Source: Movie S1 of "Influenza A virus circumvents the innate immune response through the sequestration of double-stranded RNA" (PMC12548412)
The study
The authors look for double-stranded RNA in influenza A virus-infected cells by immunofluorescence, and image viral ribonucleoprotein complexes (vRNPs: viral RNA with nucleoprotein and polymerase) by high-speed atomic force microscopy (HS-AFM).

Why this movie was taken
It tests the nature of a looped RNA attached to a vRNP. The vRNPs came from human A549 cells infected with a WSN-strain virus carrying FLAG-tagged PB2, collected 24 h after infection by anti-FLAG pull-down and a glycerol gradient. They lie on bare mica in buffer at room temperature, with no fluorescent label. RNase III, an enzyme that cuts double-stranded RNA, was added to the liquid (0.2 U/µl) during imaging; where the addition falls relative to the first frame is not stated. Single panel; in such AFM images brighter normally means taller. Scan area 300 × 300 nm (about 1.5 nm per pixel), two images per second, 90 s in total. No clock or scale bar is printed.

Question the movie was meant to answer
Does the looped RNA attached to the vRNP change in the presence of RNase III, and if so, when and how?

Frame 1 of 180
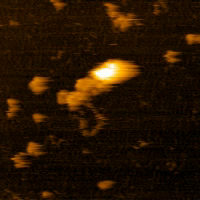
The particle is an influenza vRNP, the unit that transcribes and copies one genome segment. Normally, nucleoprotein coats the single-stranded viral RNA along a double-helical rod, and a polymerase (PB1, PB2, PA) holds the paired RNA ends at one tip. Nucleoprotein should cover new genome and antigenome strands as they emerge, so little naked RNA is expected. In test-tube RNA synthesis, however, some vRNPs lost their helical form and carried smooth loops that RNase III digested, whereas RNase A often freed only one end (PMC8271009).

Here the vRNP lies on mica as a lumpy rod roughly 130 nm long. One end stands much taller, which could be the polymerase, a folded-over stretch of rod or aggregated protein; height alone cannot say. From near the opposite, lower end, a thin RNA loop reaches about 45 nm onto the mica. It is far lower and narrower than the rod, as expected for RNA without a nucleoprotein coat, and its outline is broken in places, probably because weakly held stretches move under the tip. The smaller particles around it are probably loose nucleoprotein or vRNP fragments.

RNase III cuts both strands of a duplex, so it tests whether this loop from infected cells is also paired: a double-stranded loop should be severed or lost while the protein-coated rod persists. For now the loop is still present and attached, whether or not enzyme has already arrived, and its strandedness is unresolved.

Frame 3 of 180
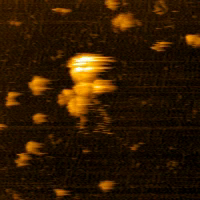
The vRNP flexes while staying in one piece: within half a second its tall end swings roughly 35–40 nm, bringing the rod more upright over its lower end, which stays near its original place. This tall part is therefore loosely held to the mica and hinged to the rest of the rod. Thermal motion or a push from the scanning tip probably moved it, since RNase III has no obvious way to swing a protein-coated rod. A lump now juts from the middle of the rod, probably a segment exposed or displaced by the swing.

The RNA loop remains attached beside the lower end. Both arms are still there and reach about as far as before, but the outer arm and far bend have become ragged, scattered dashes. That fits RNA shifting between scan lines; a cut at the bend would also leave two arms, but a single blurred image cannot show one. Cleavage is not established yet.

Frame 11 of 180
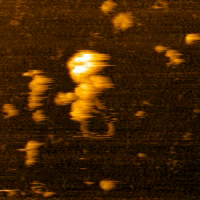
The RNA loop moves over the mica but is still attached, and there is no sign of cutting over these 4 s. It shifts between a rounded, fairly continuous ring and broken dashes, then settles into a U whose far bend joins both arms and reaches about as far from the rod as before. This weakens the earlier possibility of a cut at the bend: the raggedness was probably RNA moving under the tip. Only the outer arm's path back to the rod stays patchy, so a nick or break there cannot be excluded.

The protein-coated rod holds its new upright posture, flexing slightly at its joints, while a small side lobe near its lower half extends outward. Small particles come and go nearby. They could be loose nucleoprotein or RNase III, which are too similar in size to tell apart here. An uncut loop does not yet show that it is single-stranded, because the enzyme may not have arrived or bound.

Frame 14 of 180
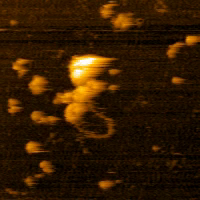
The RNA loop is still intact and attached at both ends. Over 1.5 s it goes from a U to a rounded ring, blurs into fragments, then comes back as an open curve whose outer arm can be followed, faintly, almost to the rod. A severed strand would be unlikely to recover that path, so the nick I left open in this arm now looks less likely, and the gaps more probably come from RNA moving under the tip.

The loop keeps returning to a broad, smooth arc roughly 120 nm around. Long naked single strands usually fold into compact, branched tangles, so this openness hints at a stiffer duplex, though adhesion to mica could also hold a single strand open. Only cleavage would settle it.

The rod's lowest segment shifts some 10 nm sideways without detaching, widening the loop's base, while the side lobe briefly lengthens and shortens again. Loose particles nearby rearrange and two appear beside the rod, but none can be identified as RNase III.

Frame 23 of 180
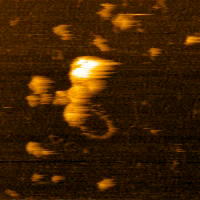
The RNA loop is again uncut and attached after another 4.5 s. Early in the interval both arms can be followed back to the rod, the outer one almost without a gap, which further weakens the idea of a nick there. The loop then narrows, breaks into dashes for about a second and returns as the same arc, with only the outer arm near the rod still patchy. A severed loop would probably retract, drift or shorten, so this looks like another spell of RNA moving under the tip.

A loose particle passes close to the outer arm just before the dashes appear. It could be RNase III or nucleoprotein, but any contact left no lasting cut.

On the rod, the side lobe rounds up into a compact knob, set off by a groove and still attached, then turns blockier as small particles line up beside it. It is probably a loosely held nucleoprotein cluster. The rest of the rod keeps its form.

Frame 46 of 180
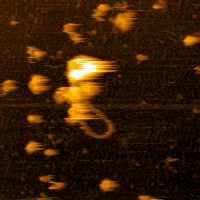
The RNA loop remains uncut for another 11.5 s and is now seen more completely than before: both arms run without an obvious gap from the rod to the far bend. It widened into a ring, broke into dashes partway through, then recovered and swung back to a narrower oval. This makes the nick suspected in the outer arm unlikely. The visible contour is still roughly 120 nm, so there is no sign of trimming. If it were a duplex, that length would be about 400 base pairs, and the repeated return to a smooth curve suits a stiff duplex, though only cleavage would test that.

The rod's lowest segment changes outline in the latest image and is crossed by streaks, so it probably shifted while being scanned; lost nucleoprotein cannot be excluded yet. The side knob stays attached as the small particles beside it move away. Without knowing when RNase III arrived, the loop's survival does not show resistance to the enzyme.

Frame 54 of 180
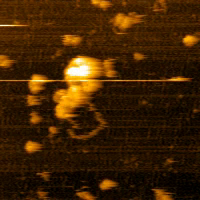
The RNA loop becomes more mobile but is not clearly cut over these 4 s. After the smooth oval persists briefly, the loop flattens, rounds into a beaded ring, breaks into dashes, then returns as a wider, thinner, kinked arc. Its outer arm and far bend can still be followed, while the inner arm near the rod's lower tip is reduced to displaced dashes. A nick there is possible, but earlier gaps of this kind healed, and the visible path is still about as long as before, so nothing substantial has been lost. RNase III binding or weaker grip on the mica could both explain the looser outline.

The rod's lowest segment regains its full outline early on, so the lost nucleoprotein I left open is unlikely. In the last half second this segment swings about 20 nm away from the loop, closing up against the side knob. That probably pulls on the inner arm and may itself have distorted it. An unidentified particle also appears beside the rod, then near its tall end.

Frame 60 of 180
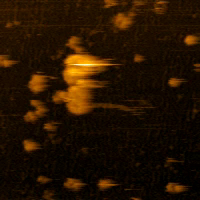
The RNA loop opens, its first lasting-looking structural change. It is still a closed oval a second after the last note. As the rod's lowest segment settles directly under the rod, the loop then flips up beside it within half a second. There its lower arm becomes continuous from the rod's lower end around the bend, making the inner-arm nick I suspected unlikely, while its upper arm now meets the rod at mid-length. In the latest image, about 29.5 s in, most of the upper arm and the bend are gone, leaving one nearly straight strand of about 60 nm with a streaky, probably free and moving end. Only a short streak remains at mid-rod where the upper arm arrived.

An unidentified particle lay near or against the upper arm for much of the preceding 1.5 s. Half a second before the opening it lay across that arm, just outside the rod; it is no longer there. It could be RNase III cutting a duplex, and the strand's straightness suits stiff double-stranded RNA, though scanning could also stretch it. Release of one end from the rod or breakage by the tip remains possible. The rod persists, and its overall dimming, shared by the neighbouring particles, is not evidence of lost height.

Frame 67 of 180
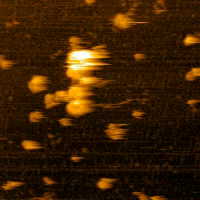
The RNA stays open as a single tethered strand over these 3.5 s. Its base, at the rod's lowest segment, is steady while its far part swings between dashes, a short stretch and, now, a thin wavy strand. That pattern suits one held end and one free end. The tip is repeatedly found about 85 nm from the rod, faintly at its end, whereas a closed loop of roughly 120 nm could stretch only about 60 nm, so real opening is now likelier than a blurred or collapsed loop.

A second, much shorter piece stays at mid-rod: a thin slanting stub, about 25 nm long, lies where the upper arm used to run and recurs in several images. It is probably the rest of that arm. If so, the RNA was cut or broken some 25 nm from the rod, about where the particle had crossed it, rather than simply released.

The strand is not progressively shortening, so one break explains it better than ongoing digestion. RNase III cleavage remains plausible but unproven.

Loose particles gather at the side knob and extend it into a short chain, probably nucleoprotein sticking together. A groove sharpens above the lowest segment, but the protein-coated rod survives.

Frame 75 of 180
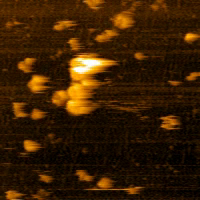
The RNA stays a single tethered strand for another 4 s, with no return of the closed loop and no progressive shortening. Its base on the rod's lowest segment hardly moves, while the far part swings lower, scatters into dashes, briefly looks forked or curled, and is now a spread of streaks still reaching about 80 nm. That supports a free, mobile end. The fork could be a folded tip, frayed strands or two positions caught in one scan, so it does not reveal strandedness.

If RNase III opened the loop, one cut has not yet been followed by obvious further cutting. Signal beside mid-rod keeps returning at the same place, as a stub of the lost arm should. This favours a break within the arm over release from the rod, although part of it may be the tall rod smearing along the scan line.

The chain on the side knob breaks up: its outer particle leaves and the knob rounds up again, so that contact was weak and reversible. The protein-coated rod survives, its tall end only flexing slightly.

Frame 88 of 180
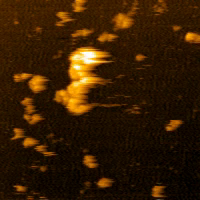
The RNA remains a single tethered strand for another 6.5 s and is not being steadily digested. It scatters into dashes that at times seem detached from the rod, but twice returns as a line from the lowest segment. Now it runs straight for about 50 nm, with broken signal continuing to about 75 nm, so the dashes were probably a swinging tether rather than a released fragment. About 2 s ago the far part briefly resembled a small ring. Its upper side did not visibly reach the rod, so a curled tip fits better than a re-formed loop. If RNase III made the opening, the remainder has escaped obvious further cutting; strandedness is still inferred, not shown.

The tall end extends about 10 nm over the last 2 s and resolves into several lumps, suggesting a partly unfolding stretch of rod rather than polymerase alone. The side knob, briefly distorted mid-interval, stays attached. Loose particles gather on the knob's side of the rod, away from the RNA; their identity is unknown.

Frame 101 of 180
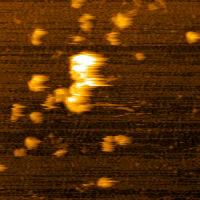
The RNA remains a single tethered strand, and digestion is still not progressing 21 s after the loop opened. Mid-interval its far half bends up toward the stub at mid-rod, so that for one image the two nearly meet and imitate a loop. Half a second later it nearly vanishes into streaks beside the lowest segment, and a second after that it returns as an almost continuous line about 95 nm long, its fullest view since opening. The loop was therefore not rejoined.

The stub shows clearly early on, as a slanting thread of about 30 nm. Tether and stub together roughly equal the former loop of about 120 nm, so a single cut or break in the upper arm, with little RNA lost, explains the opening better than release at the rod. The far part of the tether then splits into two diverging tracks and now runs about 65 nm with streaks beyond, so its free end is probably still swinging.

The tall end draws back by several nanometres, so the extension I read as partial unfolding now looks like reversible flexing. A particle docks on the side knob, leaves, and another is now attached, confirming weak, repeated contacts. The rod's brightening is shared by the background and does not show that it has grown taller.

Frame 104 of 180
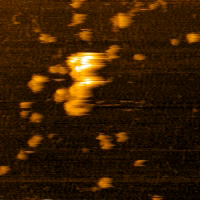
The tethered RNA keeps swinging about its base without being shortened. Over this 1.5 s it is first a nearly continuous strand about 70 nm long, then bends toward the rod's tall end with signal out to about 90 nm, and now breaks into several parallel dashes that still reach about 80 nm. The dashes probably record one mobile strand caught at different positions on successive scan lines. Splitting into separate strands or fragments is not needed to explain them. Its attachment to the lowest segment holds, and the loop does not re-form, so the opening still looks permanent while its cause stays unproven.

The lowest segment shifts about 5 nm away from the rest of the rod and the groove above it deepens, consistent with a flexible joint. The side knob loses its docked particle, while another particle appears near the tall end and a further one touches that end's opposite side. These are probably weak nucleoprotein contacts, though RNase III cannot be excluded.

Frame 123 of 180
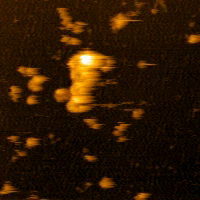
The RNA persists as a single tethered strand, still not obviously digested about 31 s after the loop opened. Early in this interval one image shows it as a continuous curve of about 90 nm that leaves the lowest segment, turns sharply past a particle cluster and meets a loose particle at its far end. That particle was already sitting nearby and stays when the strand swings back half a second later, so the contact was brief or a chance overlap. The strand then scatters, straightens to reach about 95 nm, once curls back toward the mid-rod stub without joining it, and now runs nearly continuously for some 40 nm with broken signal to about 80 nm. This range of positions still fits one free end and a single break in the former upper arm.

The sharp turn is tight for a smooth duplex, so that stretch may have a flexible or unpaired site, or be bent by protein or the tip. This weakens stiffness as evidence for double-stranded RNA.

The rod stays whole and becomes more even in outline: its separate mid-rod peak flattens and the lowest segment moves back about 5 nm, probably flexing rather than protein loss. Its tall end gains a small lobe on the RNA side, perhaps a docked particle; the side knob remains attached.

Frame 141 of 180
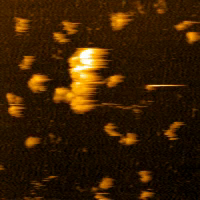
The RNA is still a single tethered strand about 41 s after opening, with no progressive shortening. It scatters into dashes for several seconds, then recovers as a line from the lowest segment, forks clearly about 40 nm out, and now reaches about 80 nm with a faint second track near its tip. The fork has recurred over the last few seconds, but two paths of roughly 85 nm would exceed the 120 nm loop, so these are not simply its two separated arms. One end caught in two positions is likelier than extensive strand fraying.

The lobe I noted on the tall end was probably a docked particle: it moves down and, within about 2 s, settles beside mid-rod, at the outer end of the stub. There it stays for the remaining 7 s, joined to the rod by a thin bridge that follows the stub's line. It probably grips the remnant of the upper arm, which would make this its steadiest partner so far and supports a break within that arm. Whether it is nucleoprotein or RNase III cannot be told.

The rod's tallest region spreads down its upper third, probably through flexing or refolding, while another particle briefly joins that end and leaves.

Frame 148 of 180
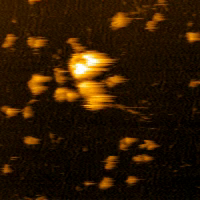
The vRNP bends at a joint in its rod, and the RNA tether moves with the lower half. A groove deepens below the tall end, whose two highest lumps draw into a compact domain. The lower half shifts toward the RNA side, its lowest segment by about 20 nm in all, mostly in the last half second. The halves still touch, so this looks like flexing at a weak point rather than breakage; RNase III is not needed to explain it.

The RNA's base follows this segment, good evidence that the strand is held there. It scatters, then recovers as a line reaching some 65 nm with faint streaks beyond. The shorter reach mostly reflects the displaced base, not clear trimming.

The side knob stays put as the rod slides away and their contact narrows, so it is probably gripped by the mica. One loose particle wanders to the upper rod, touches it and backs off; another lingers at the tall end. Both contacts look weak, and neither particle can be identified.

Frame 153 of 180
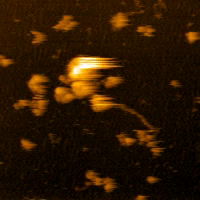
The tethered RNA swings toward a cluster of loose particles, and its far end now appears to dock there. It begins as a line with a blurred end, scatters toward the cluster, then for the last two images runs as a continuous strand from the rod's lowest segment to the particles, about 95 nm long and then about 75 nm. Losing its usual streaky end suggests that the free end is briefly held, probably by nucleoprotein, which binds RNA well; RNase III or chance overlap remains possible. The strand is sharply bent near its base half a second ago, then a smooth curve, so this flexibility is reversible. About 47 s after opening, there is still no clear trimming, since a full-length tether was visible half a second ago and some RNA may now lie under the particles.

The rod's joints keep working: the lowest segment rotates beside the middle one, then swings out, while the middle segment shifts about 10 nm toward the side knob. A narrow gap now almost separates the two segments, so breakage there cannot be excluded. The particle lingering at the tall end drifts away, confirming a weak contact.

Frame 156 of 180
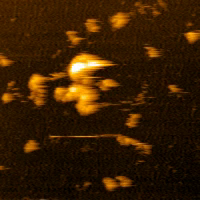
The RNA's far end lets go of the loose particles, so the docking I suggested was at most a weak, brief contact. Within half a second the strand breaks into streaks away from the cluster. It now leaves the lowest segment as a thin line and continues in dashes that turn toward the tall end, still reaching about 80 nm. About 48 s after opening, nothing substantial has been trimmed, and the end swings freely again. The single straight line running from the particle cluster below is probably a particle dragged by the tip on one scan line, not a released RNA fragment.

The rod was not broken: the lowest segment swings back some 25 nm in all and closes the gap with the middle segment, bringing the RNA's base with it. That joint therefore behaves as a reversible hinge. A small particle beside the upper rod shifts, then is replaced by a streaky bridge to a larger neighbour, probably another transient contact between proteins of unknown identity.

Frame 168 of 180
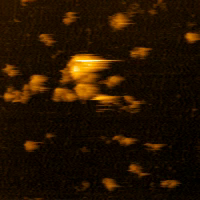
The rod's lowest segment swings out again and, with it, the RNA's base becomes hard to follow. The segment holds its place for most of these 6 s, then in the last second shifts roughly 20–25 nm toward the RNA side and flattens into streaks, leaving the middle segment as the rod's apparent end. Earlier swings at this joint reversed, so this is probably hinging during the scan, but breakage or loss of nucleoprotein there cannot be excluded.

Before that, a loose particle meets the tether about 50–70 nm from the rod and stays with it for about 3 s, longer than the previous contact with the strand. In some images streaks carry on past the particle, so it may hold the RNA short of its end, and the shorter visible line need not mean trimming. This may be nucleoprotein gripping the RNA; RNase III or chance overlap remains possible. The RNA then scatters, and now only streaks and a patchy body lie beyond the segment, so trimming cannot be judged here. The particle bridged to mid-rod keeps its place throughout, and another settles closely against the upper rod. The rod's dimming is shared by its surroundings and does not show lost height.

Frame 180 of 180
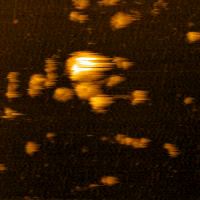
The opened RNA ends the movie still tethered, now apparently held by a particle. The lowest segment regains its full outline within a second, ruling out the breakage or loss I left open, and it stays swung toward the RNA side. A thin strand then reappears from it, first curved, then faint, now nearly straight, running to a particle that stays close for about 4 s, the longest contact yet with this free strand. Nucleoprotein gripping the RNA is likeliest, though RNase III is possible. Only about 30–40 nm of RNA shows between them; the rest may lie under the particle or the displaced segment, so late trimming cannot be excluded.

The particle bridged to mid-rod is still in place, some 27 s after it settled on the probable stub of the upper arm, so that hold is far firmer. The particle beside the upper rod leaves, while another lingers at the tall end.

Overall, the loop opened once, near 29.5 s, and never lastingly re-formed, while the rod survived. A stub on one side and a long tether on the other fit a single cut of a duplex by RNase III better than release of one end. Without knowing the addition time or seeing this vRNP without enzyme, the movie alone cannot exclude mechanical breakage.

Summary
An influenza vRNP normally keeps genome RNA wrapped in nucleoprotein, with a polymerase gripping the paired ends. This vRNP carries an additional thin RNA loop on its lower end, low enough to lack a nucleoprotein coat. From 0 to about 29 s the loop sways and blurs under the scanning tip but repeatedly recovers as a closed curve with about 110–120 nm of visible contour, clearly so at 22.5 s. Around 28–29 s it flips beside the rod, a particle crosses its upper arm, and by 29.5 s it is open.

For the remaining minute the RNA is a single tether swinging from the lowest segment, plus a short stub of about 25–30 nm at mid-rod, where the upper arm arrived. The tether's reach stays near 85–90 nm until at least 73 s, and at times extends to about 95 nm, so most of the loop remained attached. Twice it bends back toward the stub, but it does not rejoin. Its last seconds are hard to judge: by 89.5 s only about 30–40 nm shows, running to a particle.

The protein-coated rod survives throughout, flexing at joints. Loose particles, probably nucleoprotein, make mostly brief contacts, except one that settles on the stub at about 63 s and stays to the end.

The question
Yes, the looped RNA changes: it opens once, at about 29.5 s, becoming a persistent tethered strand. The closed loop at frames 46 and 58, the particle across its upper arm at 59, its opening at 60, and the tether with a separate stub at frames 64 and 91 show this. Tether plus stub roughly equal the loop, pointing to one break about 25–30 nm from the rod, near where the particle had lain, rather than release of an end. Survival of the rod fits RNase III cutting a duplex while nucleoprotein-coated RNA is spared.

Other work supports this reading. RNase III digested loops made by vRNPs in the test tube, whereas RNase A left them intact but often freed one end (PMC8271009). In the companion Movie S2, another vRNP's exposed RNA stays looped under raised tip force, although NS1 was present and could protect it.

The movie answers when and how clearly, but why only partly. The addition time is unknown, the particle cannot be identified as RNase III, and there is no matched enzyme-free control. Tip breakage remains possible, so double-strandedness is well supported but not proven by this movie alone.

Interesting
1. The rod's lowest segment swings 20–25 nm and returns without breaking. Loop-bearing vRNPs made in the test tube were deformed and broke under less force than intact ones (PMC8271009), so this joint may be where nucleoprotein has lost its RNA. I am confident of the movement, but not of that cause, nor that it occurs without tip force. Varying the imaging force and comparing vRNPs with and without loops would test this.

2. The opened strand survives at least 43 s without clear trimming, although in earlier test-tube work RNase III went on shortening such loops at a tenth of this concentration (PMC8271009). The strand also turns sharply in some images. It may contain unpaired or protein-bound stretches, the mica may shield it, or little active enzyme may have been present. Confidence in survival is fairly high; in the cause, low. Known duplex and single-stranded RNAs on mica, given RNase III or a single-strand-specific nuclease, would separate these.

3. A particle stays on the stub for about 27 s, and another with the long strand for the last 4 s or so. They may be free nucleoprotein capturing exposed RNA, or RNase III holding a cut end. Confidence in the long stay on the stub is high; in the identities, low. Adding purified nucleoprotein, an RNA-binding mutant or cleavage-dead RNase III to naked strands and measuring dwell times would test it.

